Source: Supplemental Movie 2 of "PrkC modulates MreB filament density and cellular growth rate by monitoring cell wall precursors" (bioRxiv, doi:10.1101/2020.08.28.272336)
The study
The authors ask how the rod-shaped bacterium Bacillus subtilis matches cell wall synthesis to nutrient conditions. They follow MreB, a protein that forms short membrane-associated filaments and belongs to the Rod complex, which builds cell wall, and compare it with growth rate.

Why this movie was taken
It follows individual MreB molecules in cells grown in different media, as a check on measurements made with other MreB fusions. Cells (strain bYS40) express HaloTag-MreB, sparsely labelled with the dye JF549 (50 pM, 30 min, then washed), so only a small fraction of MreB is meant to be labelled. Greyscale shows JF549 fluorescence by TIRF microscopy, which lights only the region near the coverslip. Five panels, left to right, are labelled LB, CH, Glycerol, Glycerol and Maltose. LB and CH are rich media; glycerol and maltose are presumably carbon sources in S750 minimal medium. The difference between the two glycerol panels is not stated. Frames are 0.5 s apart with 0.5 s exposures; the printed clock runs from 0 to 89 s. Scale bar 1 µm.

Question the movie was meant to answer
How do single MreB molecules move, and how does their speed compare between growth media?

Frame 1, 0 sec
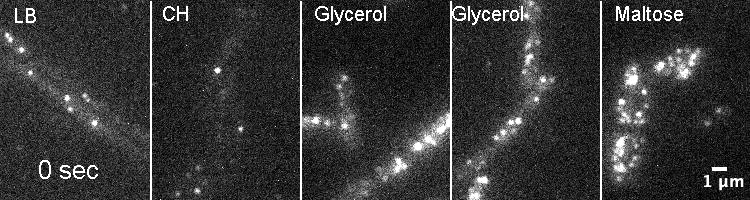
Each rod-shaped *B. subtilis* cell keeps its shape by inserting new wall along its sides. MreB forms short filaments on the inner face of the membrane as part of the Rod complex, whose enzymes polymerise and crosslink peptidoglycan. Earlier work showed that these filaments travel around the cell's circumference, driven by wall synthesis itself, so MreB speed reports how fast the machinery advances. A labelled subunit held in a filament should be carried along with it, crossing the illuminated side of the cell before curving out of the TIRF field. The experiment asks whether that speed changes with nutrients.

At time zero, MreB appears as compact spots on the cell surface in every medium. With a 0.5 s exposure, freely diffusing molecules would blur, so the spots are probably subunits held in filaments, while the faint haze along the rods may include diffusing protein. That haze shows the LB cells as two chains lying side by side; the upright maltose chain also looks doubled. The LB chains and the dim CH cells carry few, well-separated spots, good candidates for single molecules. Glycerol and especially maltose cells are more crowded, and their brightest patches probably combine several labelled molecules. Slower dilution of labelled protein by growth could contribute, but so could uneven labelling, so spot number is not a measure of MreB abundance. One frame cannot yet reveal motion.

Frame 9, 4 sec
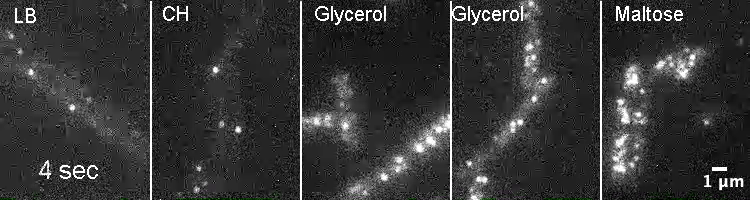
MreB is already travelling around the cells in rich media. In one LB chain, one persistent spot shifts steadily across the rod's long axis by roughly 0.2 µm in 4 s, about 45 nm/s, while neighbours toward either end drift the opposite way. Such slow, persistent steps, in both directions around the circumference, fit subunits carried in filaments by independent Rod complexes; diffusion should be faster and erratic. Two CH molecules also creep sideways by a similar amount.

Signals are also lost. One LB spot fades and vanishes without travelling far, which suggests bleaching or subunit release; another dims as it nears the cell edge, so it may instead be leaving the TIRF field. A third disappears early and returns at almost the same place, probably dye blinking or another labelled subunit joining there.

Many glycerol and maltose spots shift little, but not all. In the second glycerol panel, a molecule in the upright part of the chain moves about 0.25 µm across the rod, and one near the maltose chain's edge moves about 0.13 µm. Complexes therefore advance in poorer media too, though crowding and the short interval do not yet support a speed ranking.

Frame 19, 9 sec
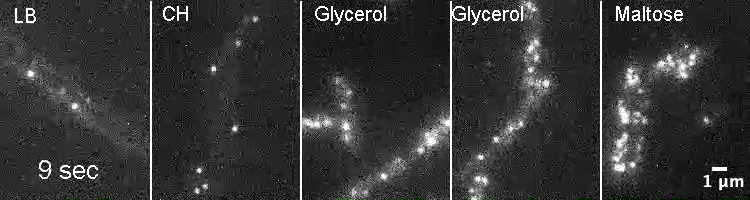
The Rod complexes in rich media keep advancing around the cell. The same LB molecule continues in its earlier direction across the rod, about 0.2 µm in 5 s, while its neighbour creeps slightly the opposite way. In CH, one molecule crosses its vertical rod by a similar distance in small, steady steps. This persistence over nearly 10 s strengthens the case for subunits carried by processive wall synthesis.

Turnover of visible molecules is quicker. Two LB spots fade out, a dim CH spot vanishes, and two new ones appear near that chain's upper end, probably subunits joining filaments, rotating into the TIRF field or leaving a dark dye state. In the second glycerol panel, one spot disappears by 6 s and another appears about 1 µm along the rod by 7 s. That jump is far too large for filament motion, so it is most likely a different molecule.

One fairly isolated molecule in the first glycerol panel barely shifts while dimming, probably in a paused complex. It is not typical of its panel: a molecule in the horizontal arm moves about 0.2 µm across its rod, and the isolated maltose molecule moves about 0.13 µm. Directed motion is thus present in every medium, with too few clear tracks to rank them.

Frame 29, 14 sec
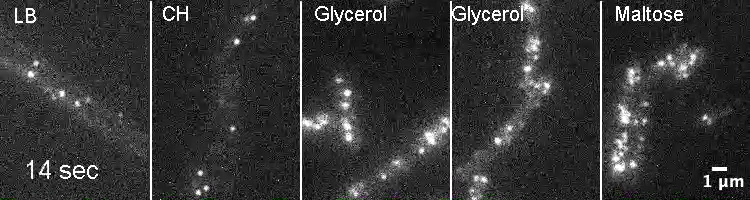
Single MreB molecules keep creeping across the rods in all media. The isolated maltose molecule shifts almost 0.2 µm in 5 s (roughly 35 nm/s) across its faint rod, while a spot in the neighbouring chain holds still, so stage drift is unlikely. It was already moving this way before a dimmer spot emerged beside it. In LB and CH, tracked molecules cover about 0.2 µm, but an LB neighbour barely moves, so complexes differ within one medium.

One CH molecule at its rod's edge dims progressively between 10 and 14 s. A single dye should bleach in one step, so this one was probably carried around the curve out of the TIRF field. Faint smears appear mid-chain in CH at 11–13 s, possibly unbound MreB diffusing during each exposure. New LB spots again suggest exchange or entry into view.

In the first glycerol panel, the isolated molecule still hardly shifts, but two molecules in the short upright chain creep in opposite directions, as independently running Rod complexes would. In the second, one near the bend moves about 0.25 µm. The media cannot yet be ranked.

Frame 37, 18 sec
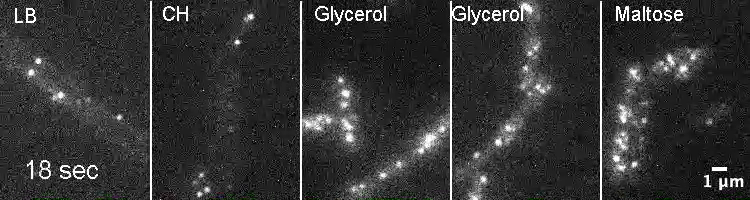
Rich-media complexes keep advancing. In LB, one molecule travels about 0.25 µm across the rod in 4 s (roughly 55 nm/s), while a molecule farther along creeps the opposite way, again as expected for independently running Rod complexes. In CH, three neighbouring molecules shift together by 0.15–0.2 µm. A dim fourth among them moves the opposite way, so they are probably complexes running in parallel, not a cell being displaced.

The brighter isolated maltose molecule vanishes within about a second, an abrupt loss fitting bleaching or release. It had crossed about 0.4 µm of its cell since the start, at a nearly steady 25–30 nm/s and mostly with no other spot near it, so its travel is secure. The dimmer molecule beside it stays put until 18 s and may sit in a filament whose synthesis has paused.

A mid-chain CH molecule instead fades gradually as it shifts slightly, probably moving out of the TIRF field. Glycerol's isolated molecule still barely moves, but the two in the short upright chain continue in their opposite directions. A new spot in the second glycerol panel suggests exchange or entry into view.

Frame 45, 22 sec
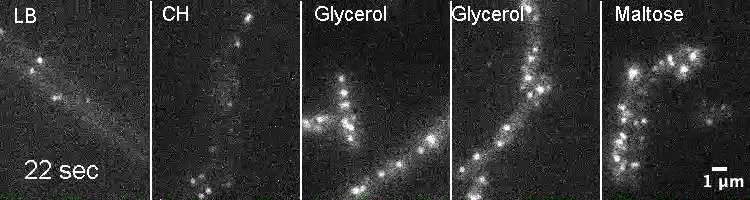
The clearest change is turnover of labelled MreB, while much of the filament pattern persists. In the first glycerol panel, the diagonal chain's crowded patch loses a spot from its upper end, then about halfway through the interval resolves from a streak into two separate spots. Bleaching or release of molecules around them explains the change better than filaments moving apart. This supports the earlier inference that bright patches combine several labelled molecules. Farther down that chain, a pair at the lower end creeps together across the rod by about 0.15 µm (roughly 40 nm/s), whereas the molecules between hardly move, so active and paused complexes share the chain.

In LB, the upper pair creeps about 0.15 µm across the rod, slower than the fastest earlier track. A downstream molecule moves about 0.15 µm before disappearing within about a second around 21 s; loss that fast fits bleaching or release better than travel out of the TIRF field. A spot appears beside the lower CH group by 19 s, probably joining a filament or entering the TIRF field. Maltose's pattern largely holds.

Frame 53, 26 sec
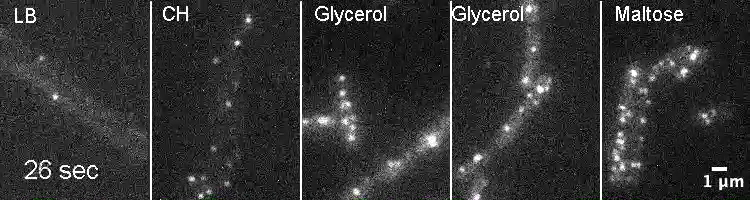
MreB molecules exchange into and out of view while others keep travelling. In the dim maltose cell, a second spot appears within about a second, roughly 0.4 µm from the existing one, then stays nearly put beside it. That is too sudden for filament-like creep, so it is probably a subunit captured by a filament or a dye leaving its dark state. A third, dim at first, moves about 0.2 µm across the same cell. Several weak spots also emerge along the bend of the long maltose chain, while one member of a bright pair vanishes by 24 s, leaving its partner in place.

In the second glycerol panel, a molecule dims at 23–24 s and recovers at the same position, which fits blinking or rebinding at a nearly stationary filament.

In LB, one of the upper pair vanishes abruptly with little travel; its partner creeps about 0.2 µm across the rod while dimming, perhaps leaving the TIRF field. In CH, molecules at both ends of the group cover about 0.2 µm (roughly 40 nm/s), some of them in opposite directions, while two others hold still. Moving and paused complexes therefore coexist within one medium.

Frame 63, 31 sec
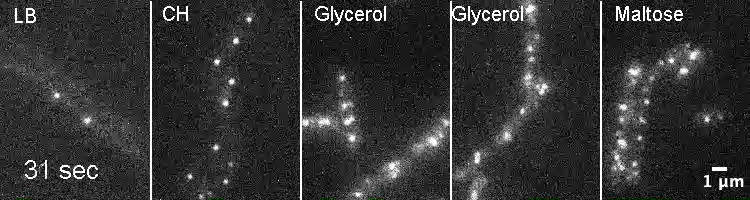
MreB molecules in CH keep moving across the rods: two molecules near one edge creep inward by about 0.15 µm and brighten, while one closer to the midline shifts about 0.2 µm the opposite way. Opposing travel argues against stage drift here, and the brightening fits complexes being carried around the curve into the TIRF field.

LB shows what may be filament capture. A dim spot appears downstream at 29–30 s, then by 31 s a brighter, sharp one sits roughly 0.7 µm away. Filament creep cannot cover that. Both spots appear in one frame between, as a single molecule jumping mid-exposure or two molecules would give. The established LB molecule advances slowly (about 0.15 µm), while its dim partner disappears by 28 s.

The isolated maltose cell now shows travel in both directions. Its earlier pair close on each other by about 0.15 µm apiece until they overlap near 30 s, leaving one spot; the third molecule creeps on and is gone by 31 s, and a fourth appears about 0.5 µm from it. In the second glycerol chain, an upright-part molecule covers about 0.2 µm. Bleaching or release still cuts many tracks short.

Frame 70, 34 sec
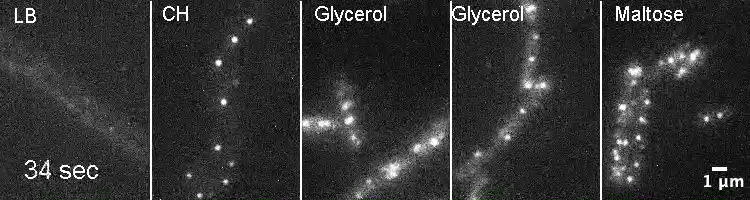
MreB keeps advancing in CH, where most persistent molecules move 0.1–0.2 µm across their rods in 3 s at 30–45 nm/s, some in each direction. Such opposing travel again fits independent Rod complexes. One mid-chain CH molecule, bright for only about 2 s, instead fades over several frames. A dim neighbour remains beside it, so its apparent sideways shift is probably overlap, and bleaching or release is as likely as travel out of the TIRF field.

LB loses both molecules: one vanishes abruptly by about 31.5 s, the other dims and is gone by 33 s, with little travel in either. Bleaching or release is likely, and LB tracking pauses until new molecules appear.

In the isolated maltose cell, two molecules persist. The newer one sits about 0.5 µm from where an earlier molecule was lost at 31 s, so it is a different subunit, and it moves about 0.1 µm across the rod; the other shifts less. A new spot appears by 33 s in the long maltose chain, probably through subunit capture or dye recovery.

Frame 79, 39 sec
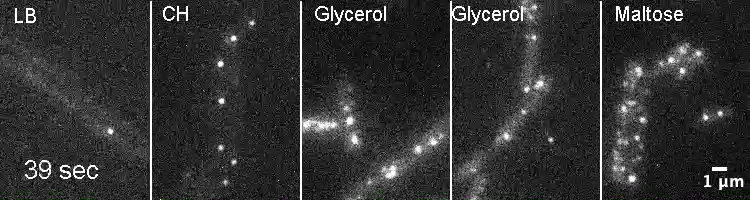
Directed MreB motion stays clearest in CH. Two molecules shift about 0.2–0.25 µm across their rods while one lying between them moves about 0.2 µm the opposite way. Whole-cell drift would move them together, so independently running Rod complexes fit better. The two molecules nearest the lower side of that group disappear by 39 s, so their tracks end there.

LB regains a molecule to follow: a barely visible spot brightens over about 3 s while moving about 0.15 µm. Gradual brightening with travel suggests a complex curving into the TIRF field, although recovery from a dim dye state is possible.

Maltose loses labelled molecules. One of a close pair at the chain's bend fades, the spot below it is nearly gone by 39 s, and others dim in place, most likely through bleaching or subunit release. Of the survivors, one at the foot of the long chain crosses about 0.15 µm, and both isolated-cell molecules creep about 0.1 µm in the same direction (roughly 25 nm/s). A glycerol molecule in the diagonal chain moves similarly, while others hold still. The spot appearing beside the second glycerol chain lies off the visible cell, so it is probably stray dye or protein on the glass.

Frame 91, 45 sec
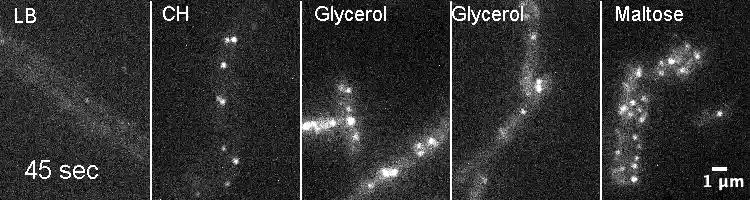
Rod complexes in glycerol and maltose now show clear travel. In the first glycerol panel, two molecules in the diagonal chain cross their rods by about 0.2–0.3 µm in 6 s (roughly 40–55 nm/s), and one in the second panel covers about 0.3 µm. In the long maltose chain, molecules near its lower end move about 0.15 µm in opposite directions (roughly 20–25 nm/s), so neither drift nor a cell roll explains them. Other maltose molecules hold position.

Elsewhere in that chain, new spots appear from 41 s onward and mostly stay put, probably through subunit capture or dye recovery. In the isolated maltose cell, one molecule vanishes by 44 s after crossing about 0.15 µm since 39 s; since it was still bright at 43 s, bleaching, blinking or release is likelier than a slow exit from the TIRF field.

LB again loses its only clear molecule, around 41–42 s; the faint spot at 45 s lies over 2 µm away, so it is a different molecule. In CH, a second spot joins an established one by 41 s and remains beside it, while two others shift about 0.2 µm sideways.

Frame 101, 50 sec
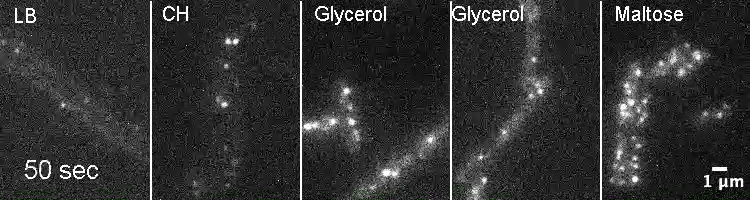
CH gives clear directed MreB motion. The molecule just below the upper pair creeps about 0.2 µm across its rod in small, consistent steps over 5 s (roughly 40 nm/s) while dimming, as expected for a subunit carried toward the edge of the TIRF field. The pair above it shifts 0.1–0.15 µm. Three molecules farther down the CH chain fade over several frames with little travel; because they dim together, that stretch of cell may have lifted slightly from the coverslip, though separate losses are possible.

LB regains molecules by 46 s. One brightens almost in place, while others appear for only a second or two, probably through brief capture or blinking.

In the first glycerol panel, two of three clustered molecules disappear by about 48 s, leaving one that creeps about 0.1 µm, and a molecule low in the diagonal chain moves about 0.2 µm (roughly 35 nm/s). In the long maltose chain, two molecules advance about 0.12–0.15 µm at 25–30 nm/s. In the isolated maltose cell, a spot appears by 48 s almost 1 µm from the surviving molecule but close to where another was lost at 44 s, so that one may have blinked or been replaced on the same filament.

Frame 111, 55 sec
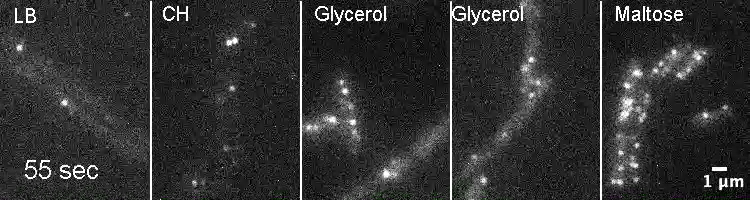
LB's Rod complexes are moving again. Both labelled MreB molecules shift across the rod by about 0.2–0.25 µm in 5 s (roughly 35–50 nm/s) and brighten, as expected for subunits carried toward the best-illuminated part of the membrane. They travel the same way, though, so a slight shift or roll of the cells could contribute.

Elsewhere, molecules mainly replace one another. In CH, the bright mid-chain molecule is lost by about 52 s, and another appears about 1.3 µm away, then moves little, probably after capture by a filament. Low in the second glycerol chain, a molecule seems to jump about 0.4 µm within a second; a second spot briefly coexists with the first, so this is substitution, not travel.

A bright molecule in the first glycerol panel vanishes abruptly at about 52 s without moving, fitting bleaching or release. In the long maltose chain, the two molecules that were advancing continue by about 0.12–0.16 µm (25–35 nm/s), one in each of its side-by-side rows, while many around them hold still. That is close to the slower LB molecule, so moving complexes in maltose need not be much slower.

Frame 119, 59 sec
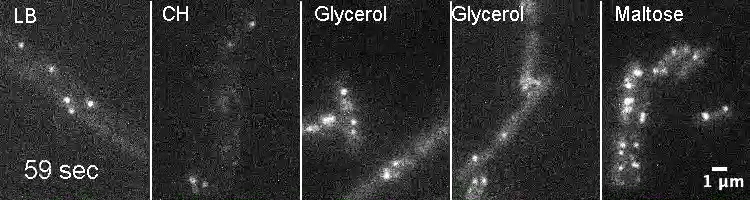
LB gives good evidence of an advancing Rod complex. The established mid-chain MreB molecule continues across the rod by about 0.2 µm in 4 s (roughly 55 nm/s), and the one farther up, in the adjacent chain, creeps the same way. Of two molecules that appear near the first by 56 s, probably captured by filaments or recovering from a dark dye state, one creeps about 0.1 µm and the other holds still. Because that one stays put, the cell shift or roll I raised last time is less likely, and complexes appear to advance and pause independently.

CH mostly loses molecules. The mid-chain spot disappears by about 57 s; one of the bright upper pair vanishes, and its partner dims nearly in place, ending those tracks through bleaching, release or exit from TIRF. At CH's lower end, two molecules begin moving apart, each by about 0.15 µm.

Several molecules also fade at the second glycerol chain's bend and in the outer arm of the long maltose chain. Both molecules in the isolated maltose cell persist with less than 0.1 µm of travel, consistent with slow or paused synthesis.

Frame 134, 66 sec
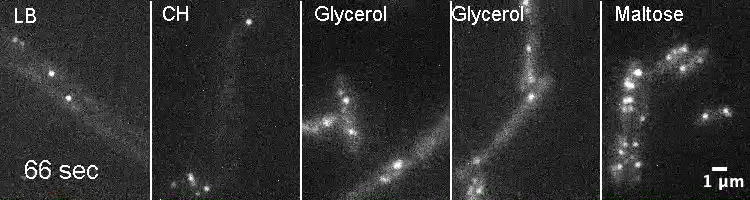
Single MreB molecules show directed travel in several media. In CH, the upper molecule crosses the bent end of its cell steadily by about 0.3 µm in 7 s (roughly 40 nm/s), while two lower molecules move apart by about 0.3 µm each. Drift cannot produce opposite motions, so independent Rod complexes fit best. In LB, the upper mid-chain molecule covers about 0.35 µm and brightens, travelling opposite to the one that led last time, which stops at about 62 s while still bright. A complex that advances and then halts like this has probably paused. One neighbour also advances about 0.2 µm before vanishing at 63–64 s; the other stays still until it is lost at about the same time.

Motion is also visible in poorer media. In the isolated maltose cell, one molecule edges about 0.15 µm across the rod (roughly 20 nm/s) while its partner holds still. In the first glycerol panel, a molecule in the diagonal chain shifts about 0.15 µm sideways while dimming, though overlap could mislead there.

The short upright glycerol chain also shows replacement: its top molecule fades as another brightens about 0.6 µm below, with both briefly visible. Bleaching or release plus capture probably explains that.

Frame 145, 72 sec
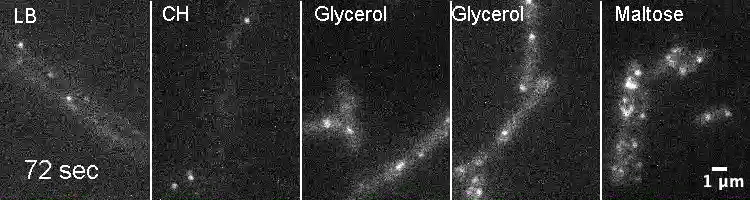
Replacement of visible MreB molecules, rather than travel, dominates this interval, most clearly in the second glycerol chain. Its bend molecule is lost by 68 s and the one above by 70 s. By 70–71 s new molecules sit 0.8–0.9 µm from each lost one, and another appears farther down the chain. Filament creep cannot bridge those dark gaps, so bleaching or release followed by capture elsewhere is likelier. The new molecules then hold nearly still, as expected in filaments.

CH's upper molecule continues across its cell's bent end, by only about 0.15–0.2 µm, while dimming. The lower CH molecules stop their earlier separation: one vanishes by 70 s and two stay put. Both persistent mid-chain LB molecules also barely move, so slow or paused complexes occur in rich media too.

The isolated maltose pair shifts slightly in the same direction while dimming, so cell movement could contribute and this adds little to the earlier evidence for travel there.

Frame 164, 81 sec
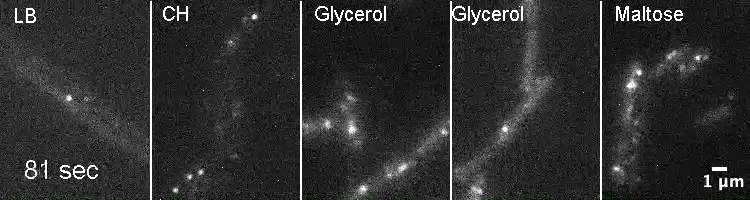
Labelled MreB keeps disappearing, but LB and CH each show complexes advancing. The uppermost LB molecule crosses the rod by almost 0.4 µm in 7 s (roughly 50 nm/s), then is lost by 80 s. It retraces the path followed there at 50–63 s in the opposite direction, so either one complex reversed near the rod's edge, where the spot was dim, or another molecule took over. The mid-chain LB molecule stays fixed for the full 9 s, so it probably sits in a paused complex, and its immobility argues against stage drift. At CH's lower end, one molecule shifts about 0.3 µm while its neighbour barely moves.

At CH's bent end, a second molecule appears about 0.6 µm from the established one by 73 s and outlasts it, so that step is replacement, not travel. The newcomer then advances about 0.3 µm by itself (roughly 30 nm/s).

In the second glycerol chain, one molecule creeps about 0.2 µm as others vanish; one low in the first panel's diagonal chain covers about 0.25 µm. The long maltose arm loses most of its spots, probably to bleaching, while its brightest patch shrinks in place. The isolated maltose molecule dims, returns about 0.3 µm away by 77 s, then vanishes; its identity across that gap is uncertain.

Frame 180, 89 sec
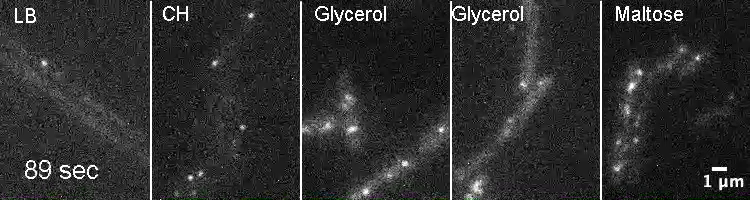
Directed MreB travel continues in glycerol and CH. In the first glycerol panel's diagonal chain, the molecules nearest its two visible ends each creep 0.2–0.25 µm across the rod in 8 s (roughly 25–30 nm/s), in opposite directions. The chain's outline turns by far too little over this time to produce that, so independent Rod complexes are the better explanation. CH's upper molecule shifts a similar distance in small steps, as does one at CH's lower end, at about 30 nm/s, so this interval does not separate CH from glycerol.

LB's mid-chain molecule, still until about 82 s, edges slightly across the rod as it dims and is gone by 89 s; a paused complex that moved off again, or bleaching or release, would fit. Another molecule appears far up the chain by 85 s and barely moves.

In the second glycerol panel, two molecules appear at the bend while the long-lasting one fades. Several maltose spots emerge and hold position, so the losses there at 81 s were not simply permanent bleaching; exchange or dark-state recovery contributes. Across the movie, single tracks in every medium show slow directed motion and pausing, but one field per medium is too little to rank the media.

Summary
*B. subtilis* keeps its rod shape by inserting wall along its sides. Earlier work showed that wall synthesis drives MreB filaments around the circumference, so a labelled subunit held in a filament should be carried across the rod. The clearest tracks in every medium do this, in small steps lasting 10–30 s. Examples are LB at 0–18 s and 47–62 s, CH at 26–51 s, glycerol at 8–20 s and 35–48 s, and maltose at 0–14 s and 37–55 s. Neighbours sometimes travelled in opposite directions, so the Rod complexes probably run independently. In every medium, other molecules held nearly still, probably in paused or slow complexes. Molecules also appeared and vanished throughout, through some mix of capture, release, bleaching, blinking and movement around the curve out of the TIRF field. Glycerol and maltose cells began crowded and became sparser by 89 s, while LB and CH stayed sparse.

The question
Partly. The movie shows how single molecules move: slowly, persistently and mostly across the rod, in both directions, with stationary periods. Among 6 s track segments with clear sideways travel, median speeds were 37 nm/s in LB, 29 in CH, 25 and 30 in the two glycerol panels and 22 in maltose. The middle halves overlap (27–45 in LB, 18–29 in maltose), and poorer-media tracks can match rich ones. For comparison, MreB filaments elsewhere averaged 37 ± 16 nm/s (PMC7468405), and another group reported speed nearly doubling from poor medium to LB (PMC5467245). The order here hints at modestly faster motion in LB but does not establish it. There is one field per medium, segments from one molecule are not independent, and crowding distorts positions in poor media. Tracking across many cells is needed.

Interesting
1. Complexes stop, and may turn back. One LB molecule crossed its rod at 47–62 s, then stayed bright and nearly fixed for about 20 s. Two other LB molecules and one glycerol molecule appeared to reverse, though another molecule taking over is possible. Stop-and-go motion and reversals were reported before (PMC7468405). The cause is unknown: lack of substrate, a lost synthase or light damage. Test: co-track MreB with RodA or PBP2A, varying light dose and lipid II supply.

2. A spot returns at the same place (second glycerol panel, 23–26 s). Filaments may recapture subunits at a lasting site, but dye blinking is equally plausible. Test: measure blinking in fixed cells, then repeat with two dye colours.

3. Poor-media cells carry more labelled spots at 0 s. Denser filaments are an unlikely reason: in the companion filament movie, a rough count finds no more per cell area in maltose or glycerol than in LB. Slower dilution by growth could retain labelled protein, or labelling may be uneven. Test: label all MreB to saturation and follow label dilution against growth rate.

